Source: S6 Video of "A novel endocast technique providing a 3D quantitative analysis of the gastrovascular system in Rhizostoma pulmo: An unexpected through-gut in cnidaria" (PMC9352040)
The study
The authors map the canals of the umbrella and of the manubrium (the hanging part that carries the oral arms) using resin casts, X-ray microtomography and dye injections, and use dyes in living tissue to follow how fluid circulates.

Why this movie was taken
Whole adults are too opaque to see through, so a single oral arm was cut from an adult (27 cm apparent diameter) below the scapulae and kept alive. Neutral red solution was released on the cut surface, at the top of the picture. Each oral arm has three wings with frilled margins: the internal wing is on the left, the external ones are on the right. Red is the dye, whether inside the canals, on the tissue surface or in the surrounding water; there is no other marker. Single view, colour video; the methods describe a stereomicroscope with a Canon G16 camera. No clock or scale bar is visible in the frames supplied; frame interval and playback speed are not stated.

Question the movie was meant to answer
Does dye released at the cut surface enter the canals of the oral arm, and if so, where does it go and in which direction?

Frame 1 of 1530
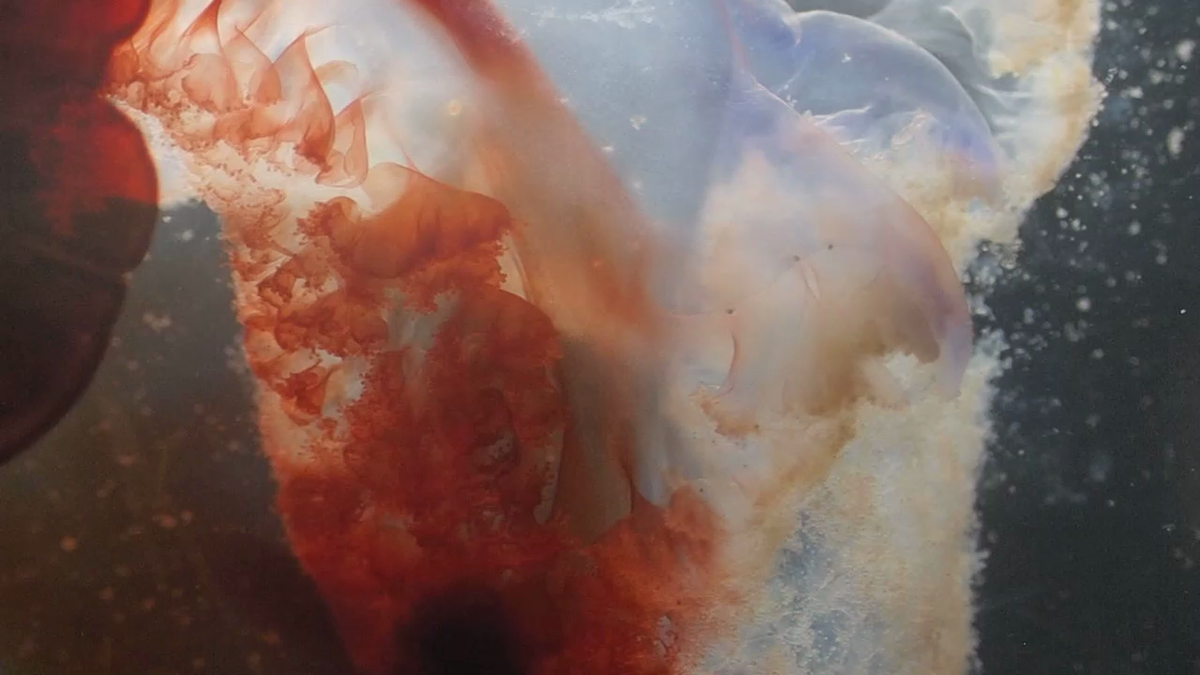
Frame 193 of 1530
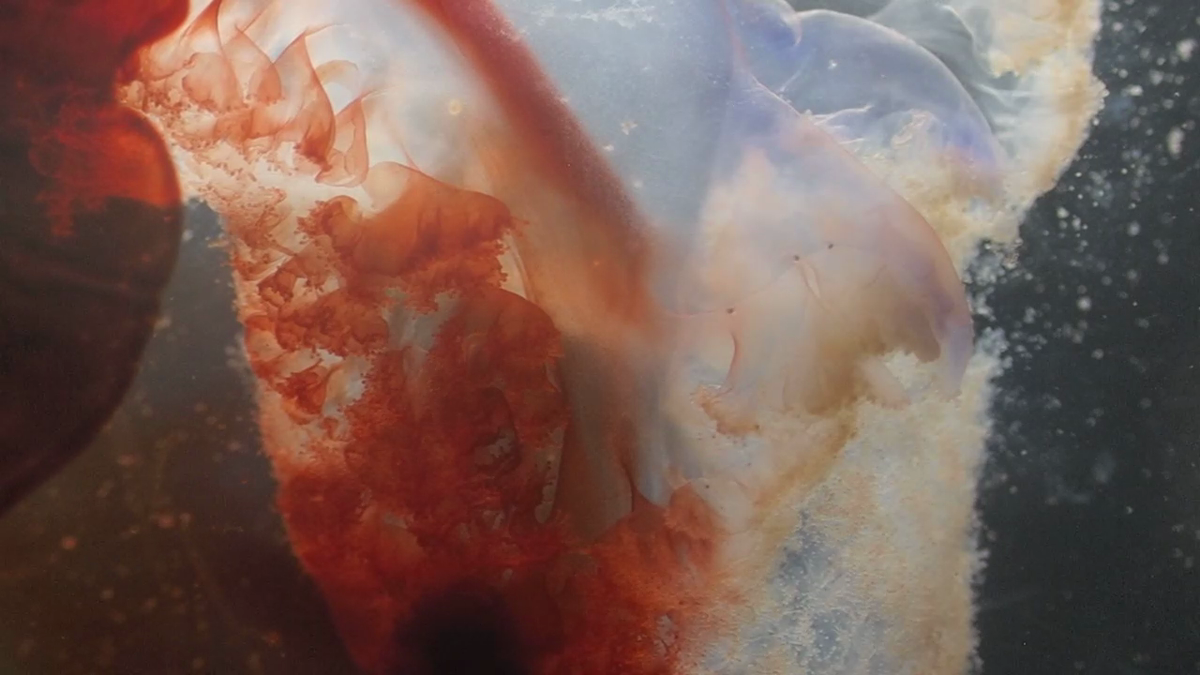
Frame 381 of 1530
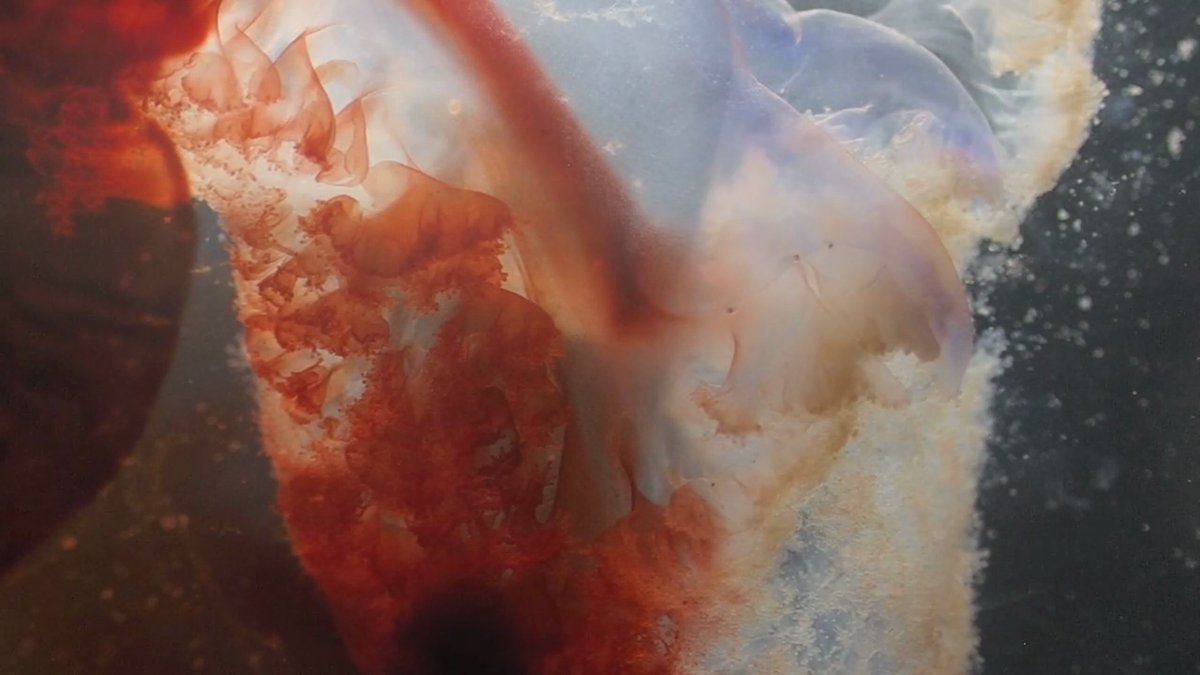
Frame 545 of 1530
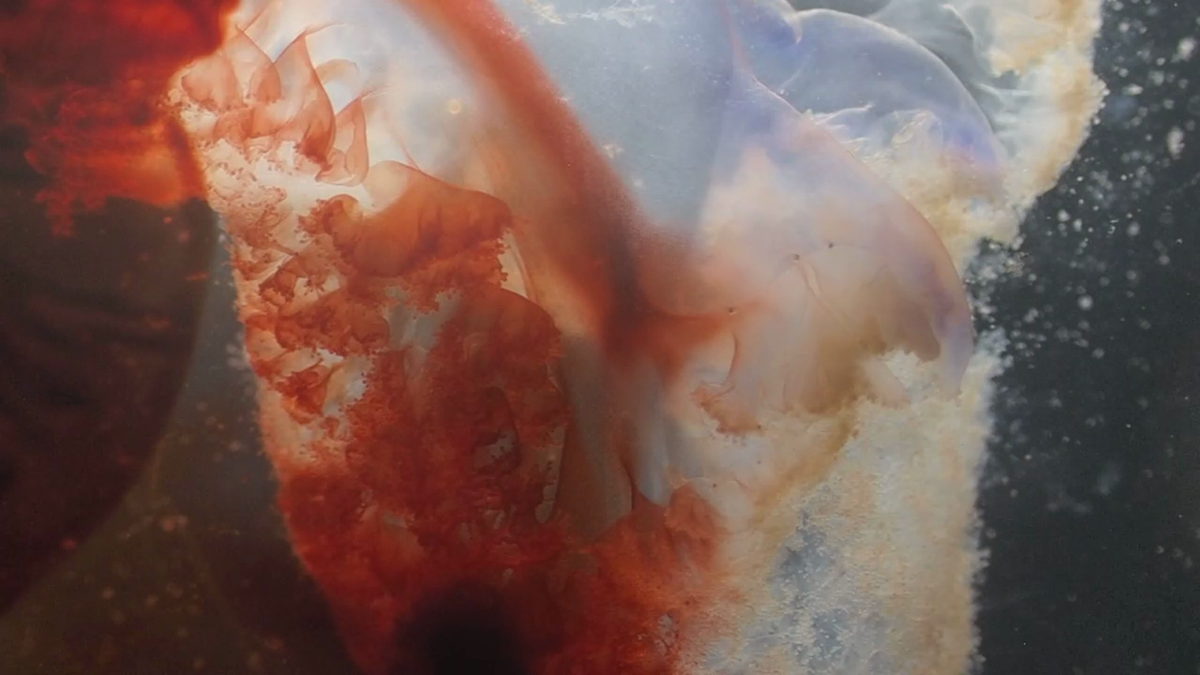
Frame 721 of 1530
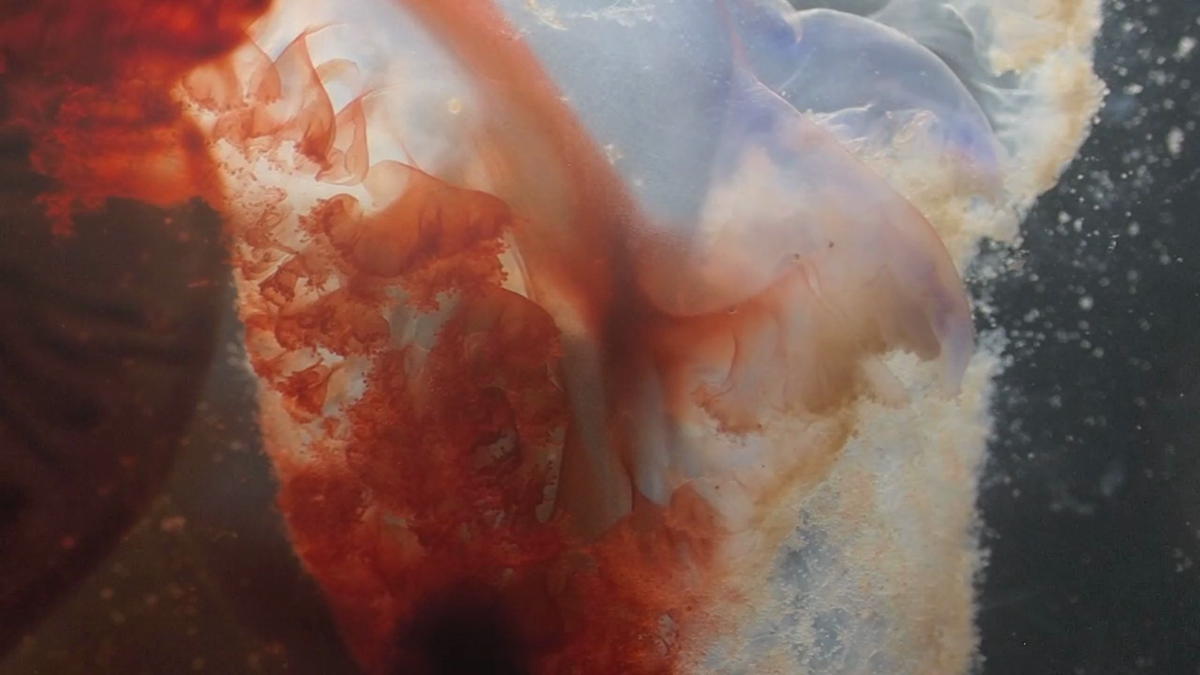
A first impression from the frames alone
Specks in the clear water move toward the internal frills at about the pace of the advancing dye edge. Seen: before the dye covers them, at least two pale specks in the clear gap shift toward the internal wing by an amount similar to the nearby dye edge, and the gap keeps narrowing until it is almost closed. The frill itself does not move. Inference: the water between cloud and wing is moving with the dye, so the cloud may be drawn toward the frills and not only spreading under its own weight. That would be expected if the internal frills take in water while the outer canal lane carries fluid outward. Water pushed ahead of a spreading dense layer, with return flow above it, would look similar. The notes treat this movement as external and uninformative.

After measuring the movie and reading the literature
Specks beside the dyed jellyfish arm stay put
The pale specks that seemed to travel with the red dye towards the jellyfish's frilled arm mostly stay in place and are simply covered by it, so this clip gives no sign, though no disproof, that the frills suck in water.

The test that would settle whether the frills draw in water, suspended beads beside live and fixed arms, is not available here. What can be tested is whether the specks move with the dye. They do not.

A single oral arm of the barrel jellyfish was cut off and neutral red was released at the cut. In frames 1-193 the clear gap beside the internal wing does close: at row 300 the edge advances 34 px, with the frill still to about half a pixel. Of 30 long speck tracks in that gap, none moves toward the frill above 2 px per 100 frames, 21 are still and 6 move away. With brief tracks included, 4 of 58 move toward it, at 2.5-5.1, well below the edge's general pace; 12 move away. Synthetic specks near the edge's pace were recovered 34 of 36 times. The named white specks hold position to 0 px and remain, reddened, after the dye has covered them.

The likely source of the illusion is two similar white specks about 20 px apart. The dye hides the nearer first, so between sparse frames one seems to have travelled; my own first tracker made that swap.

The dye front shows no consistent pull toward the wing. Its speed is 11.1 px per 100 frames at 50-30 px from the margin and 12.0 at 30-10 px, with 7 of 11 rows faster nearer, and 6 of 11 and 4 of 10 at other thresholds. It continues past the margin over the tissue, but more slowly in 9 of 10 rows. Windowed speeds on some rows do rise modestly during frames 300-700. Passive or ambient spreading is therefore likely (75%) but not shown; drag, binding or weak uptake could explain the slowing. Small motes and a yellow rod move outward, which fits return flow or drift and is too sparse to show outflow.

In S7, from the same arm, 55% of 85 tracks near the wing move away and 21% toward; that field has its own drift.

The paper attributes dye on the inner frills to external diffusion and says its attempt at the inner wing failed because mucus blocked the openings. Its inflow claim rests on S7 and other evidence, which this result does not test. The nearest other paper, on Cotylorhiza, followed dye inside canals. Nothing new remains.

Seen: stationary specks in one clip. Inferred: that they are resting debris under the dye. Untested: the cause of the spread, and water speed at other depths.

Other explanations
1. Ciliary inflow to the internal frills drives the cloud. The decisive test (suspended beads, live versus fixed arm) cannot be run here. For: the paper proposes inflow there; mild windowed speed rises; the front slows once past the margin. Against: 0 of 30 long tracks follow, no consistent speeding-up at the margin in 3 thresholds, dye continues past it, and the authors say mucus quickly blocked openings of all wings. About 8% as main driver; a weak contribution is not excluded.
2. Water pushed ahead of a spreading layer carries the specks. Against: they are still. About 5% for the specks; untested for water at the dye's own level.
3. Outflow from the internal frills. For: long-lived movers 6 away, 0 toward (sign test p=0.03) and the rod. Against: with short tracks 12 away, 4 toward (p=0.08), tracks not independent, and return flow or drift would look the same. About 5%.
4. Camera or arm drift: rejected, about 0.5 px.
5. Compression hiding motion: frame differences peak about every 128 frames, so very small shifts may be lost, but edge, rod and motes visibly move in the same clip.

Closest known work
PMC9352040 (source; opened): same arm and dye, attributes dye on the inner frills to external diffusion, proposes inner-wing inflow from other evidence. Nearest other paper: PMC12617847 (Cotylorhiza tuberculata; passages opened): immersion in coloured seawater supports inflow at inner or proximal openings; differs in species and in following dye inside canals. PMC9992524 (Cassiopea suction pumping; abstract only, not opened): whole benthic animals and sediment. In 5 searches no paper measured flow next to excised Rhizostoma frills. Left as new: nothing positive, since the observation fails.

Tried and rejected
- Centroid tracking: rejected after it swapped specks; replaced by template matching and unbiased linking with synthetic movers.
- First edge finder locked onto debris or frill on rows 235 and 420; not used for speed.
- My earlier statements that the edge shows no later acceleration and crosses the frill at about the same pace were too strong: windowed speeds rise modestly on some rows and the front slows past the margin in 9 of 10 rows. Both are now narrowed.
- Same-time speed against distance: kept as weak evidence only; rows are neighbours, and three near rows (5.1, -0.3, 6.1 px/100fr) look like poor fits.
- S7 as a full replicate: rejected, partial only.
- Not runnable: fixed or inert arm, beads, ciliary inhibitor, undyed water.

